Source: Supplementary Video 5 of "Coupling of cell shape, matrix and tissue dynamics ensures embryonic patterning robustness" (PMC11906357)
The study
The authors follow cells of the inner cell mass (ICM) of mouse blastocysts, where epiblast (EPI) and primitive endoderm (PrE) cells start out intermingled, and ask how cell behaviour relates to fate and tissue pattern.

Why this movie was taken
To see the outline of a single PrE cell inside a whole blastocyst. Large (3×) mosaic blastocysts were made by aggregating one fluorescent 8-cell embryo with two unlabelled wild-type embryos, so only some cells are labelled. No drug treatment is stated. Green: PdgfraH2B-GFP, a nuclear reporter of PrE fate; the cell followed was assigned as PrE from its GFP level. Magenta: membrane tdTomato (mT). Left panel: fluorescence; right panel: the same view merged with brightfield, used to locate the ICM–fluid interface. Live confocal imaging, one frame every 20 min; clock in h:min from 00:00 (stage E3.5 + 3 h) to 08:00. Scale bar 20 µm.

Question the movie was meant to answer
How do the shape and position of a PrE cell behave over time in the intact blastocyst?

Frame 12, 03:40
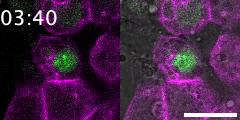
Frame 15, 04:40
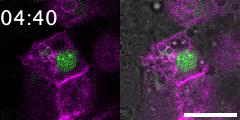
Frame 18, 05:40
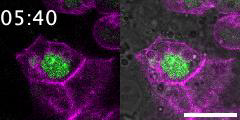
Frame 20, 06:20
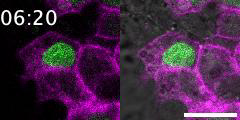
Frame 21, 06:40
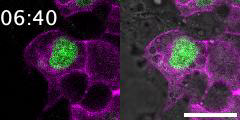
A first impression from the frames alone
One retained contact turns through about 90°, changing from a floor under the PrE cell to its side wall. Seen: the broad mT-rich contact lies flat under the PrE cell at 03:40. It tilts by 04:40, tilts further at 05:20-06:00, and stands nearly upright from 06:20 to 08:00, staying attached throughout. The turn goes in one direction over about 3 h, so single-frame focus jumps are an unlikely sole cause. Meanwhile the cell's outer side reaches the fluid and the outer-lower neighbour takes over as its support. Inference: the PrE cell may enter the surface layer by pivoting around an anchored partner, turning a deep contact into a lateral one, rather than by crawling past it. The partner bulging up beside it would give the same geometry. The notes describe separate tilts but not one continuous rotation that could be a route of integration.

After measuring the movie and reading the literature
Migrating endoderm cell turns its back on neighbour
In one mouse blastocyst, the face shared by one primitive-endoderm cell and one neighbour turned by about 90° as the cell reached the fluid surface, going from beside the cell to behind it, which is the reverse of the pivot first proposed.

This account rests on one contact of one cell in one embryo. Two things the claim needs are missing: a z-stack to prove the partner's identity to the end, and any test of what drives the turn.

In this movie a primitive-endoderm (PrE) cell in a large mosaic blastocyst shares a bright face with a GFP-negative neighbour. The first reader saw the face turn by about 90° from 03:40 and proposed that the PrE cell enters the surface layer by pivoting, a deep contact becoming a lateral one.

The turn is there. The fitted angle goes from 0° at 03:40 to 35° at 05:20, 78° at 06:20 and 88-106° afterwards, with small seed error to 06:00 and about 10° later. Video 3, the same embryo and clock, apparently in other planes, gives 0, 18, 38, 42, 45 and 77° at frames 12, 14-17 and 20, up to 12° above Video 5. Rotation of the labelled group explains about 17°, a rough figure. The partner can be followed to 06:20. After that it is probable only, because an apparent daughter of a dividing EPI cell lies close by and the Video 3 planes show only a corner contact.

The interpretation fails on direction. The cavity lies to the left of the frame. Against a hand-read cavity outline, the contact is lateral at 03:40 (normal 94° from the depth axis) and faces straight away from the cavity at 07:40 (1°). PrE depth falls from about 16 to 1 µm while the partner's stays at about 17-21 µm. The two start at about the same depth and end one behind the other.

That does not make it a simple case of crawling past. From frame 12 to 22 the PrE cell moves about 7 µm toward the cavity centre, the partner about 7 µm away, and the cavity radius grows about 7 µm. In image coordinates the partner's motion alone nearly reproduces the final bearing. So PrE movement, partner displacement and cavity growth share the effect, and the cause is untested.

The paper reports directed, protrusive PrE migration and prints this very cell in Fig. 3b; in the passages read I found no measurement of the contact's turning. The turn is what follows geometrically when two attached cells exchange depth. What is left as new is small: in this cell, a side contact may be kept and become the rear one. Following several PrE cells and their neighbours in 3D would decide it.

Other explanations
1. PrE cell actively crawling past is the main cause. FOR: Fig. 3b marks protrusions of this cell toward the cavity at 04:40 and 05:20. AGAINST: the equal shares and bearing result above. 0.15.
2. Partner sliding or bulging, pushed by the nearby division or cavity growth, is the main cause. FOR: partner shifts about 12 µm; its motion alone nearly gives the bearing; the EPI cell apparently divides 05:20-05:40. AGAINST: PrE also moves about 12 µm; the contact was already at 26-35° by 04:40-05:20, before two daughters are seen. 0.1.
3. Pivot on an anchored partner, deep contact becoming lateral (first reader). AGAINST: opposite sign in the cavity frame, and the partner is not still. 0.03.
4. Whole-ICM rotation. About 17° of 90-100°. 0.04 as main cause.
5. Plane change or swapped neighbour as cause of the whole turn. Rejected to 06:20 by Videos 3 and 5 agreeing. 0.03; a swap in the late frames alone is about 0.25.

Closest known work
Nearest, opened: PMC11906357, the source paper: same cell, directed PrE migration to the cavity. Left as new: orientation of one followed contact and depth of its partner, n = 1.
PMC8896887 (opened in passages): EPI/PrE sorting by surface fluctuations, contact angles in cell doublets; no followed contact in an intact blastocyst in the passages read.
PMC6912163 (opened in passages): PrE reporter centre shifts to the ICM-lumen interface as the lumen expands; population level. Relevant because cavity growth is part of the present explanation.
PMC3744077 and PMC4865533 (radial intercalation in zebrafish and Xenopus): abstracts only, not opened.
Plusa 2008 and Meilhac 2009: cited by these sources, not read.

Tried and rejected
Brightfield registration for rotation returned 0° in every frame and was discarded. Nucleus orientation was too noisy. Video 2 gave no usable case. The 'floor to wall' reading was rejected after placing the cavity. My own first account, mainly active advance past a depth-constant partner (0.75), was cut after setting the cell displacements and cavity growth side by side. Not run: other PrE or EPI pairs in Video 3, and any 3D or perturbation test.

